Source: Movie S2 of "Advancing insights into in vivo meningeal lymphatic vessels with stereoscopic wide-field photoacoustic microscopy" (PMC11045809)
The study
The authors built a two-wavelength photoacoustic microscope to image meningeal lymphatic vessels and cerebral blood vessels in living, anaesthetised mice, with the scalp removed and the skull intact. They use it to study drainage of cerebrospinal fluid.

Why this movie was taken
It is part of the description of tracer movement. OVA-ICG (ovalbumin loaded with the dye indocyanine green) was injected into the cisterna magna; it gives the photoacoustic signal at 780 nm and may be present as single molecules or clusters. The cyan-green signal on black is most likely this tracer. The coloured segments seen over it in the last frame are most likely computed traces whose colour codes local flow direction, not raw signal; no colour key is visible in the two frames checked. The paper made its motion-contrast image from B-scans 0.8 s apart. The mouse's genotype and age, the movie's playback timing, scale and orientation are not stated; no clock or scale bar is visible in those frames.

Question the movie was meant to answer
Does the tracer signal move, and if so, where and in which directions?

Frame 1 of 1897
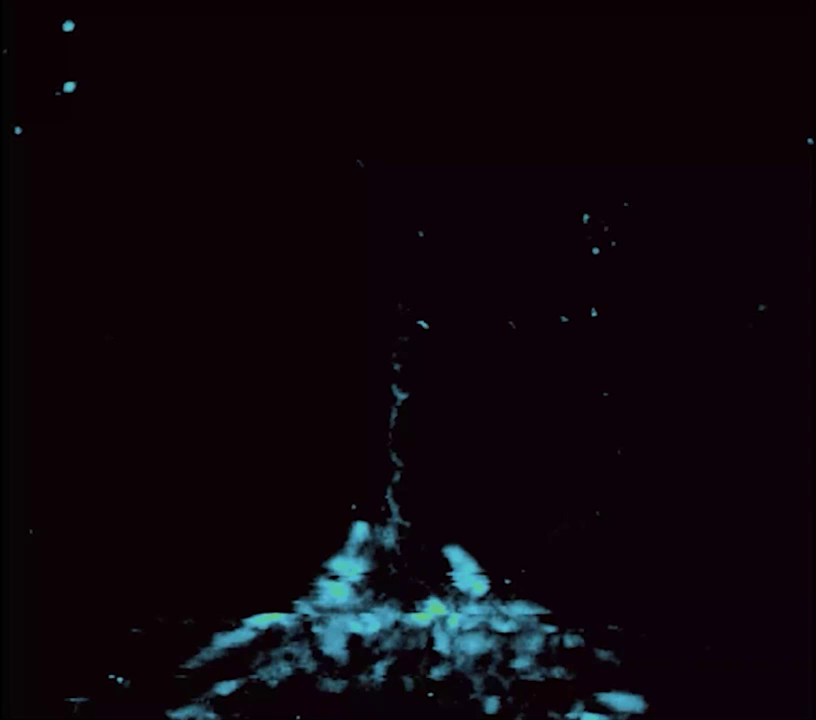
Cerebrospinal fluid (CSF) bathes the brain beneath the skull, and some of its protein reaches lymphatic vessels in the dura and then the cervical nodes. In mice these vessels follow the superior sagittal sinus along the midline and the transverse sinuses behind it (PMC9253621). The dorsal ones lack valves, and whether CSF tracers enter them directly is disputed (PMC8004496). Flow there is therefore expected to be slow and pressure-driven. OVA-ICG injected into the cisterna magna acts as a protein cargo whose movement can be followed at 780 nm.

The tracer has already spread from the injection site. It is most concentrated in a broad, patchy region at one end of the field, probably the posterior end near the cisterna, with two oblique arms and bands extending sideways. This may combine tracer in CSF spaces with tracer in lymphatics near the sinus confluence. A thin, broken strand extends forward from there along the apparent midline, as expected for a vessel beside the sagittal sinus, although a perivascular, subarachnoid or perisinusal path would look similar. OVA placed in mouse CSF elsewhere also lined these sinuses discontinuously (PMC9253621), so the gaps need not be breaks in a vessel. Isolated spots farther out could be clusters or noise. One frame shows distribution, not flow.

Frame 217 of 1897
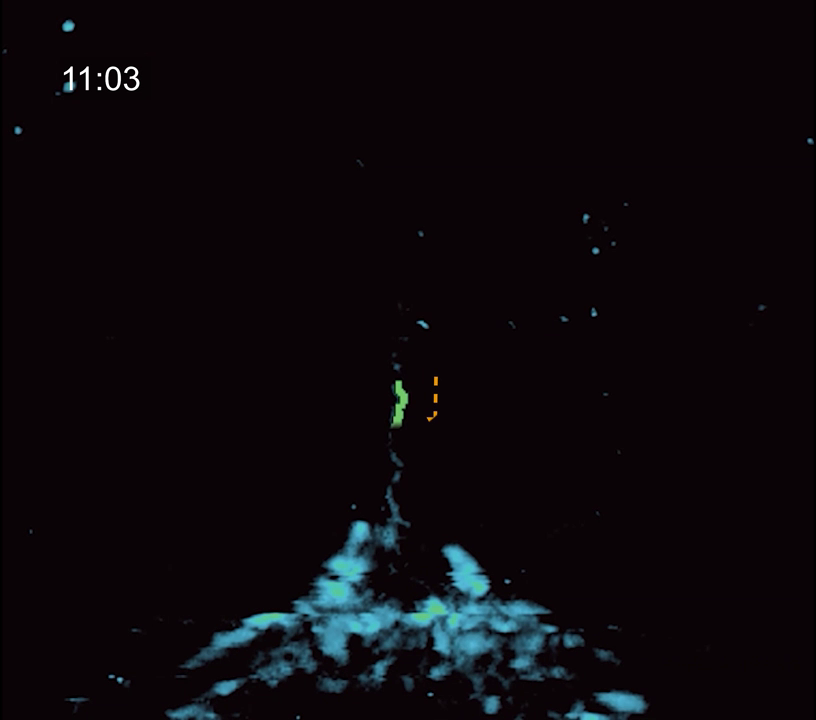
Tracer beside the superior sagittal sinus (SSS in the label) is marked by the authors as moving backward, toward the sinus confluence. A computed trace starts partway along the midline strand and lengthens at a fairly steady pace toward the tracer-rich region, with a dashed arrow being drawn the same way. The clock reads 02:03 to 11:03; given the stated 16 s interval, its leading digits are probably seconds. The trace's level, faded lower end suggests that it is being uncovered by the display, so the arrow is the better evidence for direction.

If the arrow is right, tracer probably entered upstream, perhaps after spreading through CSF and crossing into dural tissue along the sinus, and may leave by a route beside the transverse sinuses. The direction does not identify the vessel, however. Sinus blood also flows backward, whereas MRI in humans found lymphatic flow beside this sinus running forward, against the venous blood (PMC10224581). Mice under anaesthesia may differ, and no scale allows a speed that would separate blood from lymph.

The tracer map beneath stays static, so the movement rests on the authors' analysis.

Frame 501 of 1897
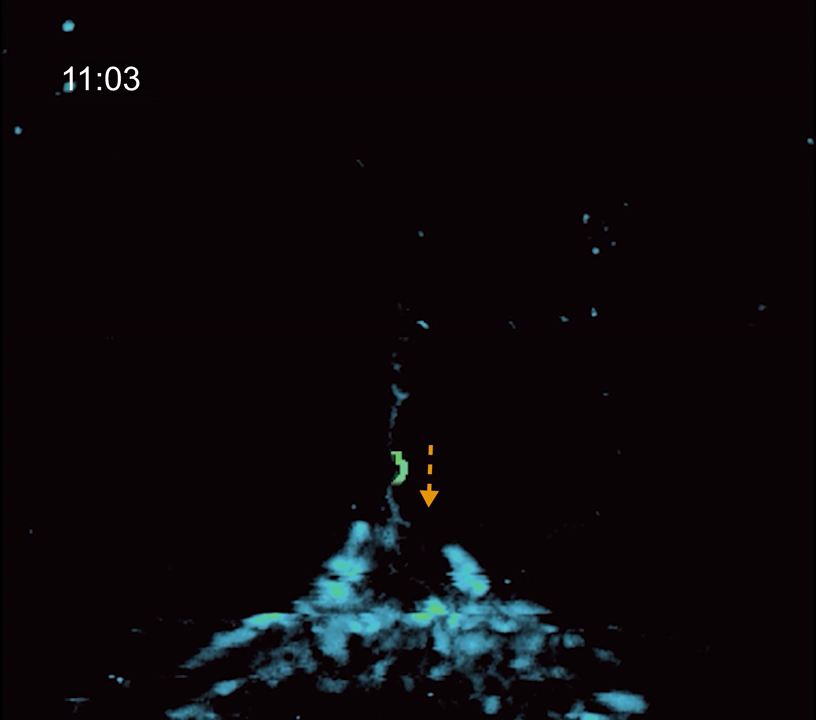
Tracer beside the sagittal sinus is marked as heading backward in a second stretch of the strand, nearer the confluence. The first trace is complete by 15:03 and is then cleared. The 16 s label returns and the clock restarts, which strengthens the reading of its leading digits as seconds. The new trace begins behind where the first ended, after an unmarked gap about a third as long as the first trace, and follows the strand's bend toward the tracer-rich region. Matching directions in neighbouring stretches favour one continuous path draining backward over a local back-and-forth shift. Because each stretch has its own clock, the movie does not show one bolus passing from one to the other.

At 11:03 this trace covers about 70% of the distance the first had covered at the same reading. That is not evidence of slower transport: the arrow is already complete while the trace has been drawn over only about four-fifths of its final length, so arrow and trace are revealed on separate schedules. The tracer map itself is unchanged.

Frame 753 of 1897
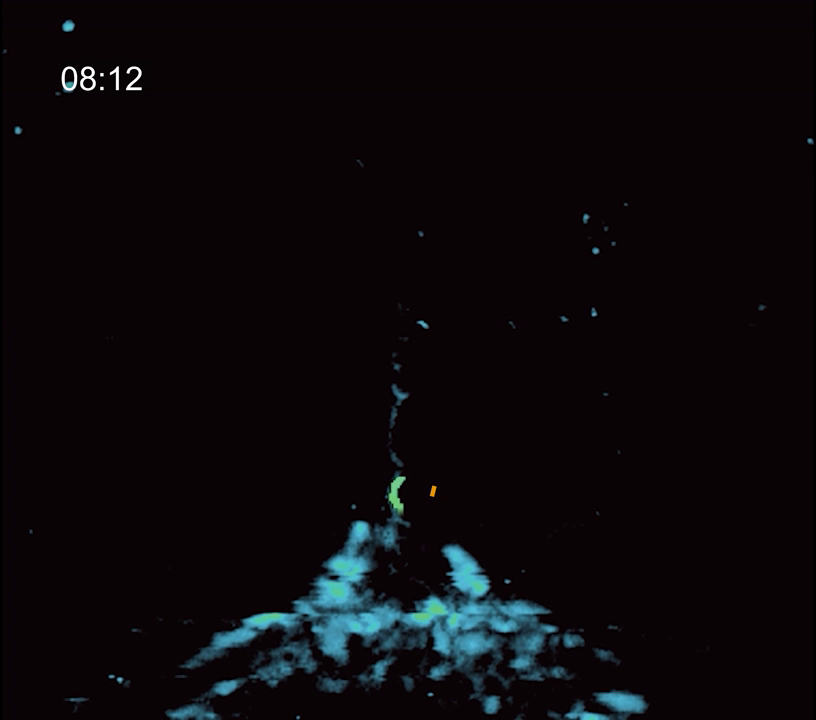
Tracer beside the sagittal sinus appears to continue backward through a third stretch, now almost at the tracer-rich confluence. After the second trace is finished and cleared, the clock restarts and a new trace lengthens fairly steadily toward that region, although its arrow has only begun to appear. It starts within the rear part of the second stretch and then follows the opposite bend, so the two traces overlap along the same path. This strengthens the case for one continuous, winding drainage path, but separate clocks still do not show a single bolus crossing them.

By 08:12 this trace is already slightly longer than the second was at 11:03. Each stretch differs in length yet is given the same 16 s, and each trace ends in a level, faded edge, so the pace looks like that of a display uncovering a finished path. It gives no transport speed for the fluid, and direction here must wait for the arrow. The underlying tracer map remains unchanged, so it cannot independently confirm flow.

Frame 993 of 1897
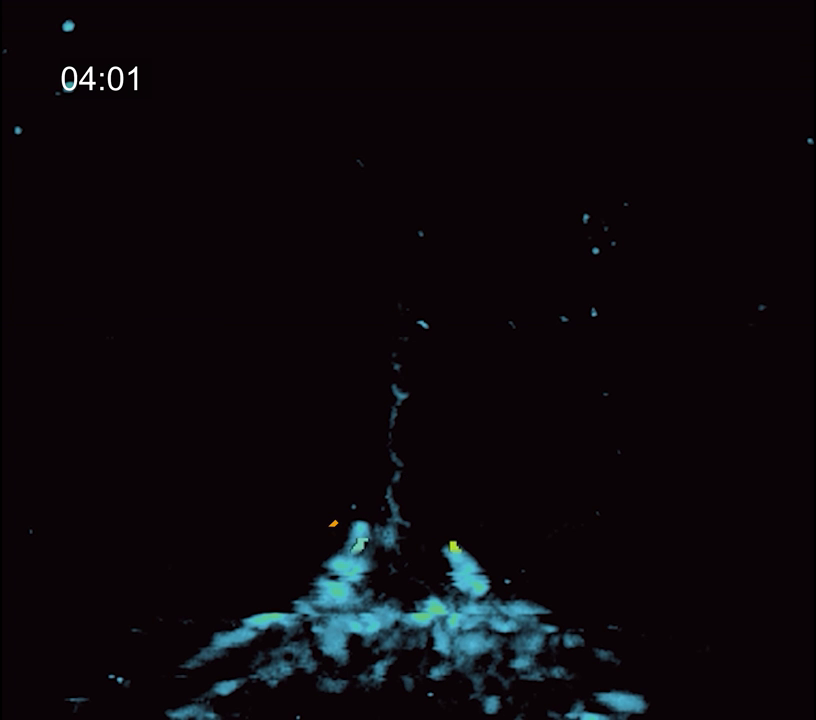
Tracer along the midline is marked as completing its backward run to the confluence, and the authors now turn to the transverse sinuses (TS in the label, presumably), where dural lymphatics would be expected to carry it sideways toward the skull base. The third sinus-side trace is complete by 15:04. Its rear end bends toward one oblique arm, and its arrow leans the same way, so midline tracer may be heading for that arm; a gap still separates the two traces.

Before it finishes, a short trace appears at the front tip of that arm, level with the advancing end of the midline trace, and both then extend in step. A sweep uncovering finished traces explains this better than two vessels starting together, so it does not show when tracer moved in each.

After the restart, small traces begin in both arms at one level: at the front tip of one arm, but behind the tip of the other, where the previous stretch left off. Fluid may therefore leave through paired routes. By 04:01 both are too short to settle direction, and only one arrow has started; their different coding suggests that the two sides diverge. The label favours paths beside the transverse sinuses, though CSF-space tracer may still contribute.

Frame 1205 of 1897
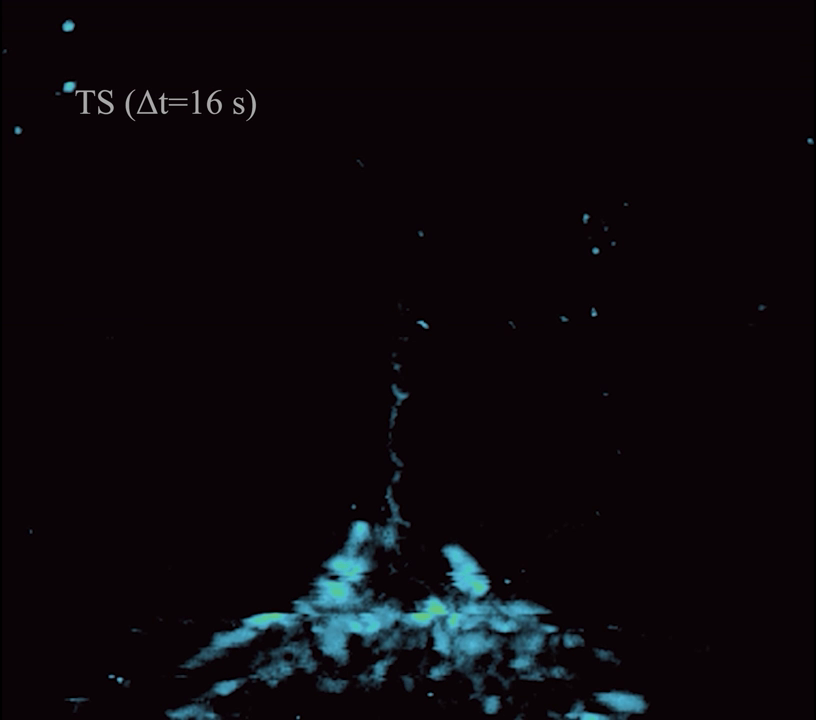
Tracer is marked as draining away from the midline along both arms, backward and outward on each side: by 15:06 the completed arrows point away from each other, which confirms the divergence I inferred from the coding. A rigid shift of the head would displace both sides the same way, so mirror-image sideways movement argues against simple drift.

The two traces extend in step, their lower ends level with each other throughout, so their growth reflects the display and not simultaneous fluid fronts. Their shapes also differ. One runs outward and backward down its arm with only a slight turn at the end, while the other runs outward and then hooks back toward the midline, so the arrow there summarises a crooked path. A looped lymphatic could bend like this, as could clusters linked wrongly by the tracking.

The divergence fits dural lymphatics following the paired transverse sinuses toward the skull base. Venous blood or CSF-space flow could also diverge here, so direction alone does not identify the vessel. No trace links the midline strand to either arm, so transfer between them remains a guess.

Both traces are then cleared and a new TS label appears, presumably introducing another stretch. The tracer map itself is still unchanged.

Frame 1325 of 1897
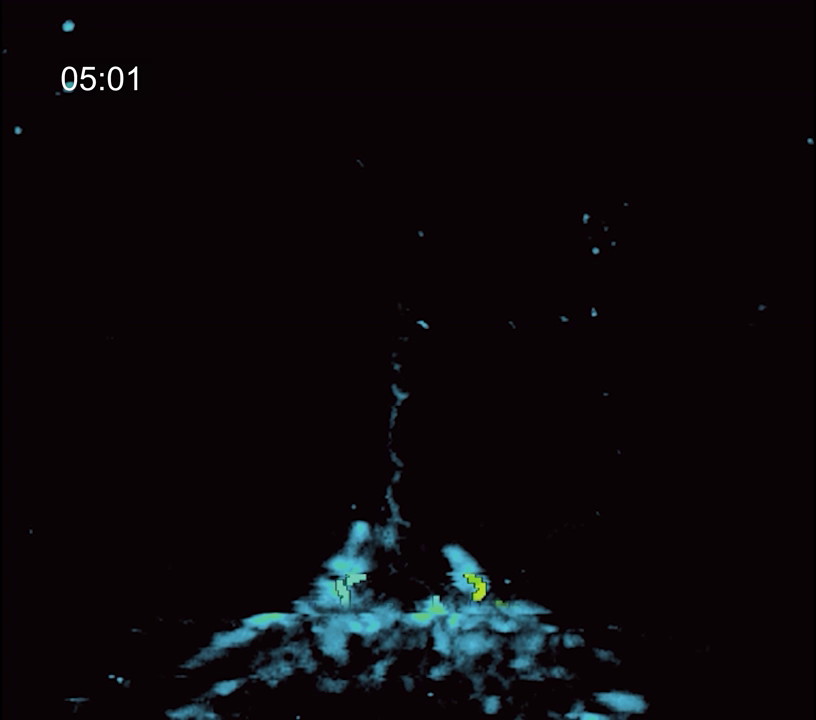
Tracer farther down both arms is now mapped on both sides, along crooked paths rather than straight ones. By 05:01 the trace in one arm includes a spur on the side facing the midline, overlapping the hook where the previous stretch ended, and a branch running backward from it. The trace in the other arm runs outward and backward, and its rear end curves slightly toward the midline. No arrows are drawn yet. The traces on the two sides again extend level with each other, so their order of appearance gives neither direction nor timing.

Small separate traces have also appeared near the confluence and just outside the second arm, as the sweep reaches their level, so tracer may be moving through several channels. CSF tracers are known to gather at uptake spots beside the mouse transverse sinuses (PMC6970982), and branching lymphatics there could bend and divide the flow. Tracer weaving through CSF spaces, or crowded clusters linked wrongly by the tracking, could look similar. Backward and outward drainage, as marked by the earlier arrows, is therefore an overall trend and not the direction of every segment. The underlying tracer map adds no independent evidence.

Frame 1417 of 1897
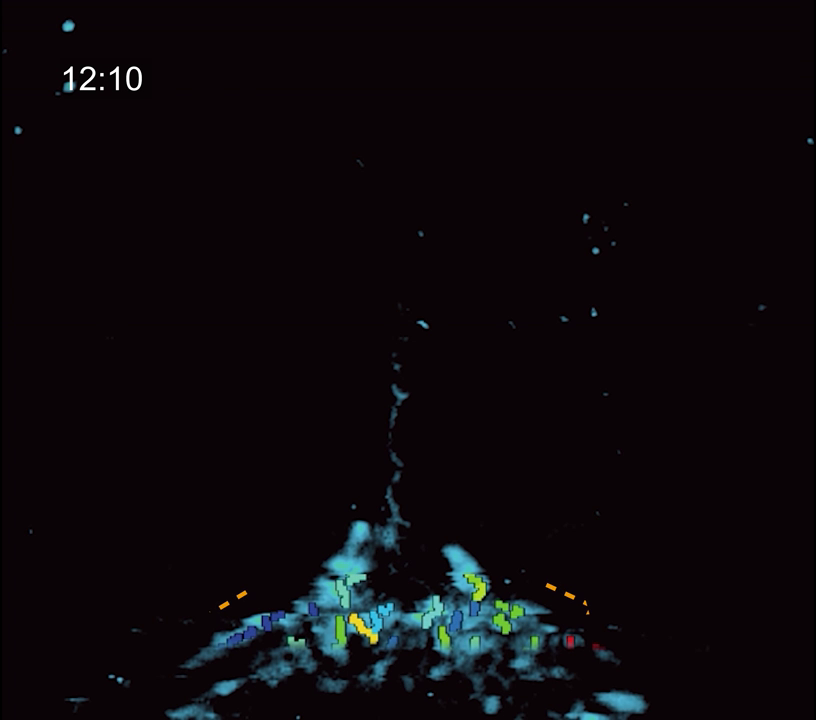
Tracer in the confluence region seems to move through many short paths rather than one channel on each side. By 12:10 the authors have marked separate segments from the midline to both flanks. Their coding varies most near the middle, where neighbouring pieces run at different angles: one prominent trace beside the midline slants backward and inward, and so do pieces on the opposite side, against the outward trend of the arms. A run along one outer band shares one code, so flow there may be more orderly. This patchwork fits branched, looped lymphatics beside the transverse sinuses feeding outer routes, but tracer mixing in CSF spaces, or noise in the motion analysis, could also produce it. Dashed arrows are emerging outside both flanks, still without clear heads, so outward drainage there remains probable.

The segments appear front to back, their faded lower ends aligned across the whole width, again as a display sweep would uncover them. Vessels of different calibre and angle would not advance along one straight line, so direction here must come from completed arrows.

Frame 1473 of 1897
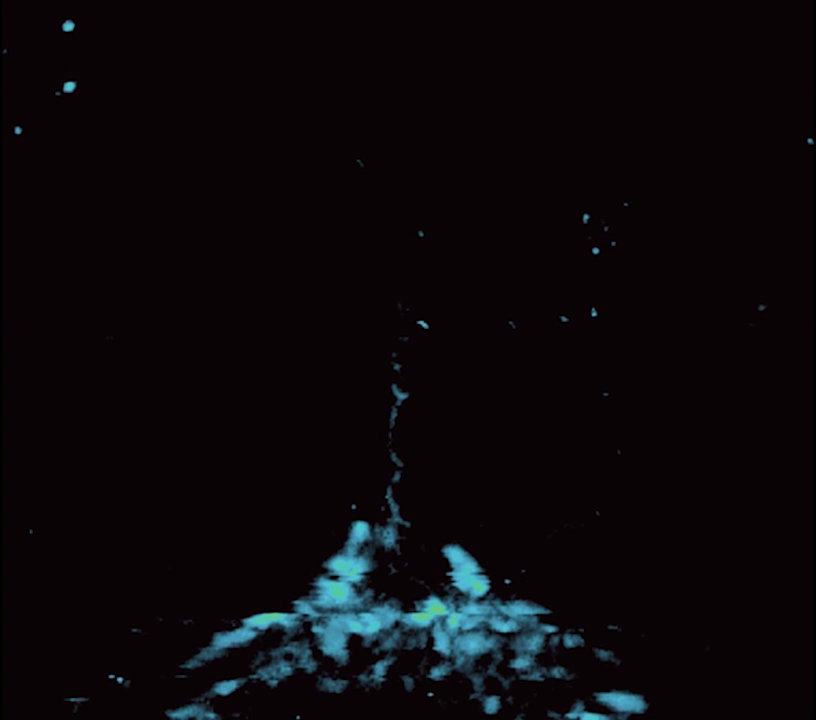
Tracer at the confluence appears to leave along both flanks, outward and backward, as the completed arrows now show; in my last note this was only probable. The outermost segments differ in coding between the two sides, as expected for flow diverging from the midline. Paired lymphatic routes beside the transverse sinuses would fit, carrying fluid toward the skull base, but veins or CSF spaces could still show the same divergence.

No arrows mark the central patchwork, so its mixed coding still allows either branched, looped vessels or a poorly resolved, noisy flow field. The arrows therefore summarise the outer trend rather than the path of each segment.

By 16:06 the arrows are gone and the traces are fading. Once they clear, the strongest tracer signal lies in patches along the arms, near the midline and on one outer band, probably uncovered by removing the traces. This is not evidence of new filling or accumulation, since the tracer map itself has not visibly changed.

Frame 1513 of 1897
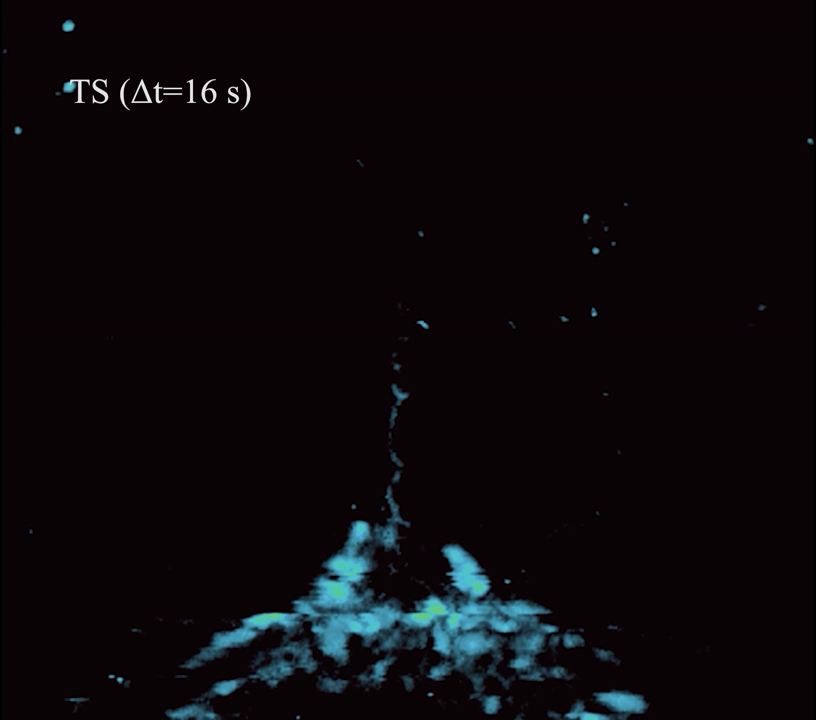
The tracer shows no visible change over this interval: with the traces cleared, OVA-ICG keeps the same pattern in the midline strand, both arms and the outer bands. Because this map has served as a fixed backdrop throughout, its constancy says nothing about whether fluid has stopped or protein is being retained.

The only new element is the transverse sinus label with its 16 s interval, which presumably introduces another stretch of that region. Earlier clocks ended at about 15 to 16, so 16 s is probably the length of each tracked sequence, or twenty steps if the 0.8 s B-scan spacing applies here. Each trace would then sample brief local movement, whereas CSF tracers in other work take minutes or longer to reach the cervical nodes. The next traces can test whether outward drainage continues farther along the flanks, but not whether the tracer leaves the skull.

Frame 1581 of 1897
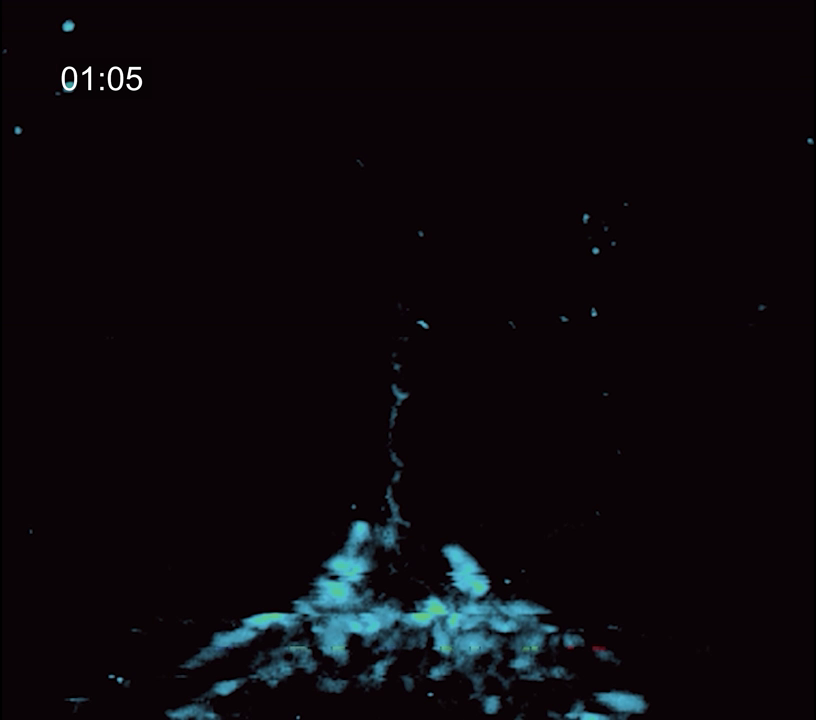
Tracer behind the confluence is now being analysed for flow, in patches lying from one flank across the midline to the other, but its direction cannot be read yet. No trace is visible at 00:06. By 01:05 short, faint marks have appeared in many separate patches, all at the same front-to-back level and cut flat along their front edges. Independent vessels would hardly begin to flow along one straight line, so this again points to a display sweep, here starting at the edge of a new analysis window that overlaps the last one.

The marks at the two outer flanks are coded differently from each other and from most of those between, although the one on one flank is still very faint. Tracer there may move at other angles, as it would if outer vessels curved away from the central channels on each side. Branches of the lymphatic bed around the transverse sinuses could do this. However, if this end is posterior, these patches lie closer to the cisterna magna, so tracer moving through CSF over the cerebellum becomes a stronger alternative. No arrows have appeared, so outward drainage here remains untested.

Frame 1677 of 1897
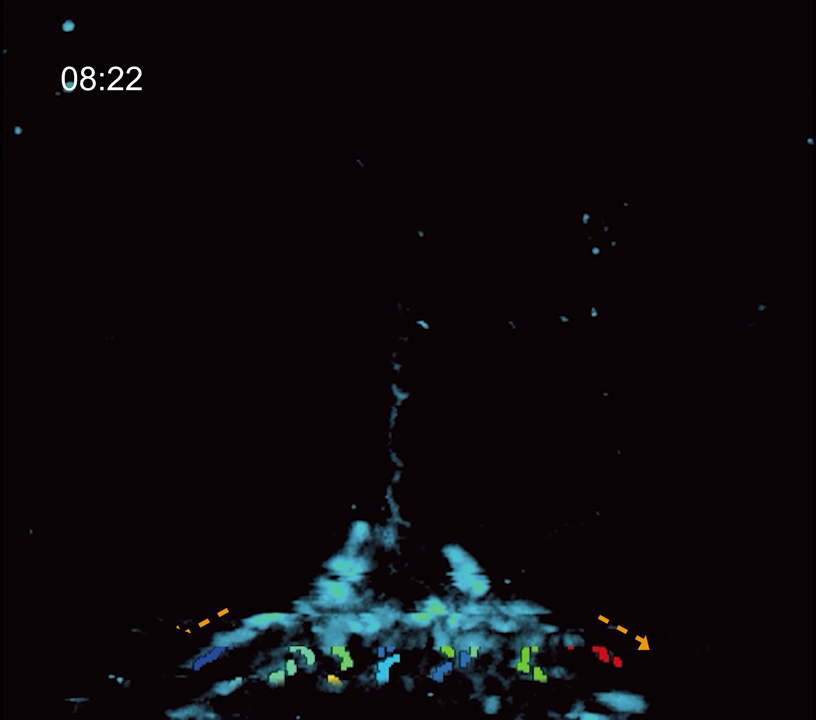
Tracer behind the confluence is marked as draining outward and backward along at least one flank, so the trend seen farther forward probably continues here. The arrow on that side now has a clear head pointing away from the midline, and its trace slants the same way. The opposite flank carries a straight outer trace sloping in mirror image, with different coding, but its arrowhead is still forming.

Between the flanks, tracer is marked in short, separate, partly hooked segments with mixed coding, some of them slanting toward the midline. Small branching lymphatics could produce these, but so could CSF eddying over the cerebellum or noisy tracking, and no arrows resolve their direction.

The clock's trailing digits roll over below 25, suggesting seconds and video frames. The traces extend in step from flank to flank, so their steady growth reflects the display and not transport speed, and the tracer map itself stays unchanged.

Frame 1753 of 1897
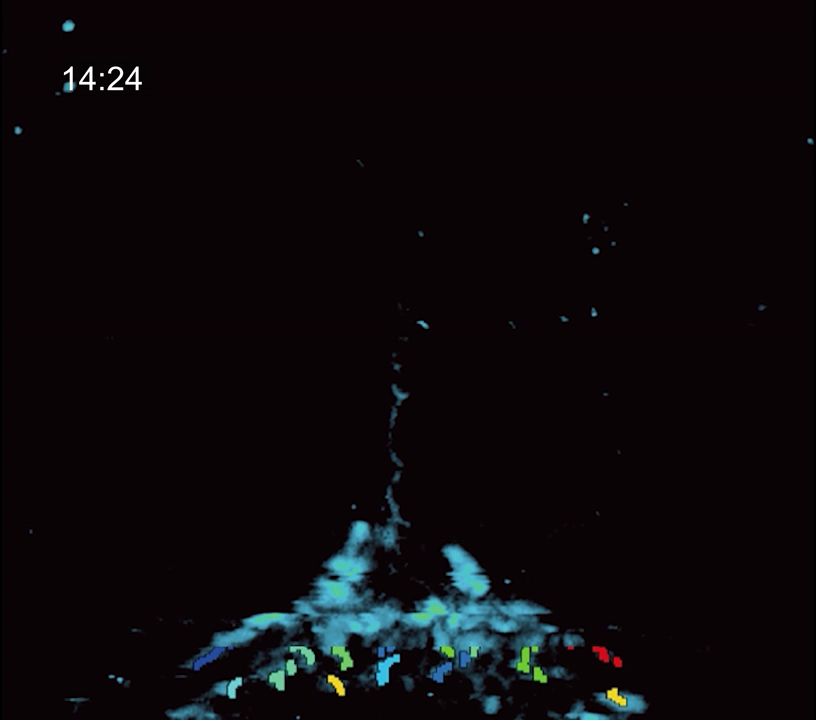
Tracer behind the confluence is marked as draining outward and backward along both flanks: the second arrow has a head by 09:21, is complete by about 10:12 and mirrors the first, so the trend I could see on only one side now holds on both. Paired lymphatic routes would fit, as would CSF spreading symmetrically over the cerebellum.

By 14:24 new short traces mark the rearmost patches. The outer ones slant away from the midline on each side, but one trace between the flanks slants backward toward the midline and shares its coding with the outer trace on the opposite side. If the coding gives direction, tracer there runs inward, against the outward trend, as it could in a looped lymphatic or an eddy of CSF, or through a tracking error. The arrows therefore summarise the flanks, not every channel.

Both arrows have faded by 11:19 while the traces stay, which is editing, not flow stopping. The tracer map is unchanged.

